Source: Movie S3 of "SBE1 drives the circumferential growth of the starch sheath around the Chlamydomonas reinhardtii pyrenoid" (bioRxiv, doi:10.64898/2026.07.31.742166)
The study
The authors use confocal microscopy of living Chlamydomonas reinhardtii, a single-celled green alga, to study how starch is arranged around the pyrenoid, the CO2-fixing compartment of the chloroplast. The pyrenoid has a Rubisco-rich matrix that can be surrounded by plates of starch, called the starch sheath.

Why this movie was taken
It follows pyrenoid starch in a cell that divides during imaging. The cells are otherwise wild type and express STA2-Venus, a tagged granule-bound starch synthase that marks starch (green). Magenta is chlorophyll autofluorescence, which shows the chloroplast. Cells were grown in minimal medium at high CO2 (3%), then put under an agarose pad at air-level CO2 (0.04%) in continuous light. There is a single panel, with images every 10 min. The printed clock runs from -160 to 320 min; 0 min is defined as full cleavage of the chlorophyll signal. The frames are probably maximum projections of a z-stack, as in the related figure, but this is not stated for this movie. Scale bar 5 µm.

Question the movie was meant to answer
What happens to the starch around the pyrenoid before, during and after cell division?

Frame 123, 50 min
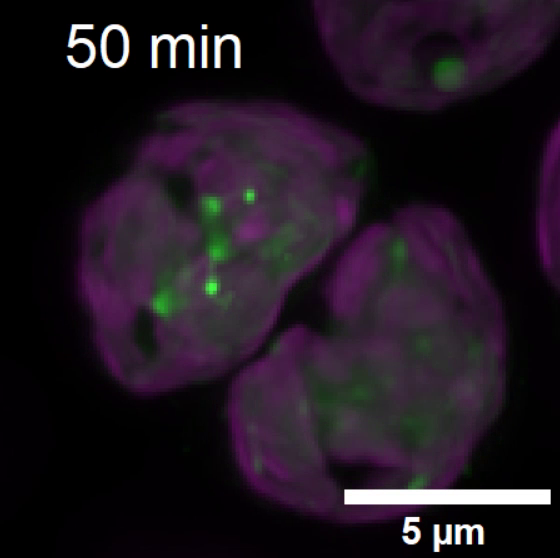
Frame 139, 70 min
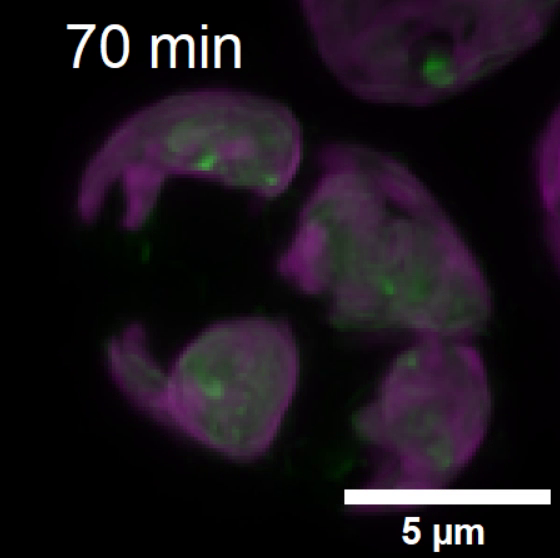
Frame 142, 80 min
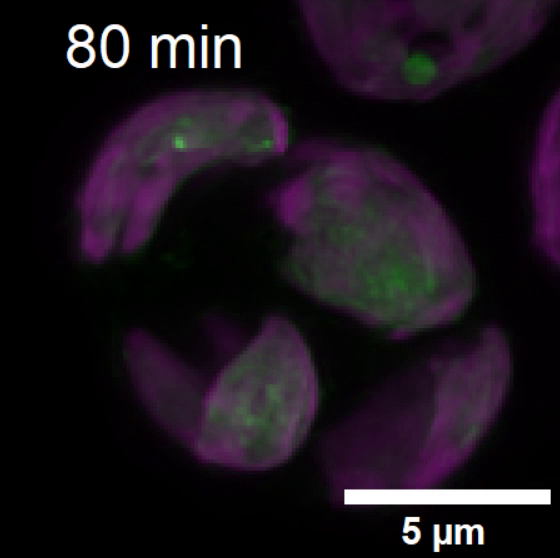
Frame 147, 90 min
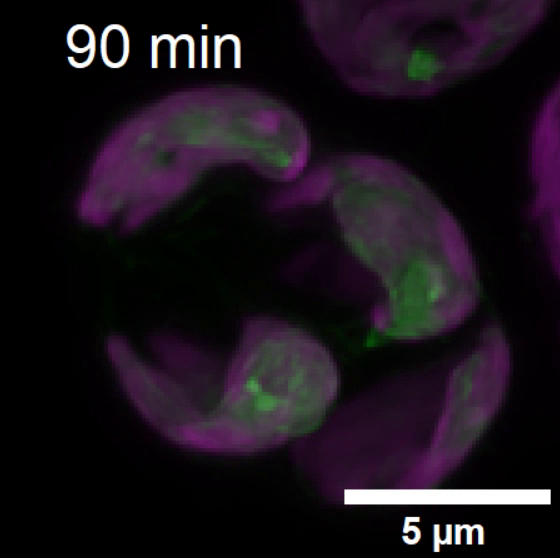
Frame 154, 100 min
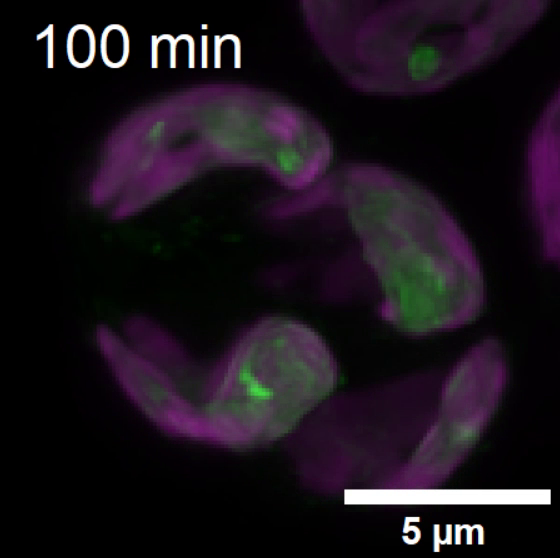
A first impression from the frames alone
Very unequal plate inheritance, yet sheath pieces form in all four chloroplasts. Seen: the first cleft opens beside the pyrenoid and nearly all bright blocks enter one daughter; the sister has only faint diffuse signal. By 280-320 min both sister halves show the clearest ring-like outlines, while the plate-bearing lineage has a cluster and a partial rim. Inference: inherited plates are not needed as templates and may not even speed closure. One cell only, and viewing angle affects how ring-like each sheath looks.

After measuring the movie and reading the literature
Daughter without starch plates still builds sheaths
In one dividing alga, nearly all the starch plates around the CO2-fixing compartment went to one daughter, yet both offspring of the other daughter also formed ring-like starch shells; the paper already reports this.

Two needed tests could not be run: tracking the sister's weak dots to her later sheaths, and relating inherited plates to closure time over many divisions. What follows rests on one mother cell.

The observation holds. Each clock step is a single image and the rest is video padding. The first furrow passes beside the pyrenoid, and the plates loosen into bright blocks inside one daughter, which holds 93-99% of thresholded granule signal at 0-20 min and 99-100% at 30 min. The sister is not strictly empty: she has one to three weak compact dots up to 60 min. After a second division near 60-70 min, bright pieces appear in 4 of 4 chloroplasts: one plate-lineage descendant at 90-100 min, one sister descendant at 120-140, the other at about 230-270, and the second plate-lineage descendant at 300-320. Rings are clearest in both sister descendants, judged by eye in flattened images.

The interpretation is partly supported. A large plate inheritance is not needed in this cell; whether small seeds are needed is untested. That plates may not speed closure is also untested. Recovery order does not follow lineage, but the first descendant to show bright pieces came from the plate lineage, which speaks against the idea. The comparison is also unclean, because granule signal in the plate-bearing lineage itself falls between 0 and 80 min, by 80% to 94% depending on threshold, and by 85% after correcting for a neighbour's dimming. Bleaching may contribute: the neighbour's spot lost a third, and the paper's Fig. 1 shows old plates dimming. Against bleaching alone, neighbour chlorophyll is steady, and in Movie S2 the plate-rich daughter keeps its signal (471 to 437 over 255 min).

The main result is already in the paper. The movie legend says one daughter inherits nearly all sheath granules, and the Results say daughters with few or no plates still assemble a sheath by reuse or new synthesis. Fig. 2 and 1 of 2 dividing cells in Movie S2 show a milder case. The nearest other paper opened, PMC13086578, shows the pyrenoid matrix dissolving and re-condensing around each of two rapid divisions, which makes rebuilding in every descendant unsurprising.

What is left is small: the signal fall in the plate lineage, and rings at about 290-320 min, later than the stated 90-180 min. Loss of old plates in twice-dividing cells is a lead, about 30% likely. Photoconverted STA2 and an independent starch label over many divisions would test it. The finding as submitted is real and already reported.

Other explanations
1. Hidden seeds: small plates in B seeded its sheaths. For: 1-3 weak dots at 0-60 min. Against: no spot above threshold in B at 80 min. Not excluded; about 35% that some seed contributed, about 10% that B received a substantial plate.
2. Projection or focus hides plates in B. Against: whole cells taken every 0.3 um (Methods), and B stays weak through reorientations. About 5%.
3. A's fall is mainly bleaching or dimming of old plates. For: neighbour spot 132 to 87 from 0 to 80 min; paper proposes bleaching of old plates, and Fig. 1O-R shows sheaths dimming while starch extends. Against: correction for that dimming leaves -85%, neighbour chlorophyll stays 39-42, and the S2 plate-rich daughter keeps 471 to 437 over 255 min, though under another interval and unknown laser dose. About 25%.
4. STA2-Venus leaves plates that remain. Diffuse green/chlorophyll in A (0.57-0.67) does not rise above B (0.58-0.71); small releases not excluded. About 15%.
5. Ring versus cluster is only viewing angle. About 60%; not resolvable in 2D.

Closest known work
PMC13484568, the source preprint (opened by DOI): same cell and same conclusion. Left as new: only the measured signal fall in the plate lineage and the recovery order, both from one cell.
PMC13086578 (KEY1; passages opened): the pyrenoid matrix dissolves before each of two rapid divisions and condenses after each. Same double-division setting; it follows EPYC1/Rubisco, not starch, in the passages read.
PMC13167743 (SAGA1/SAGA2; passages opened): starch sheath placement; the passages returned say nothing on inheritance.
PMC4283981 (SS4, Arabidopsis; search opening only, a check, not opened): granule initiation and chloroplast division without a pyrenoid.

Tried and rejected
Video padding rather than splices. Threshold dependence of the split: holds at three thresholds. Threshold and gain dependence of A's fall: -80% to -94%, so the first figure of 94% was the upper end. Release of Venus into A's stroma: not seen. Lineage predicting recovery order: not seen, n = 4 descendants. S2 lower-cell decline (326 to 82, 30 to 255 min) not used, because a daughter moves into the scale bar and edge; its more even split also means 1 of 2 S2 cells does not show strong inequality. Tracking B's dots to a sheath: could not be done.

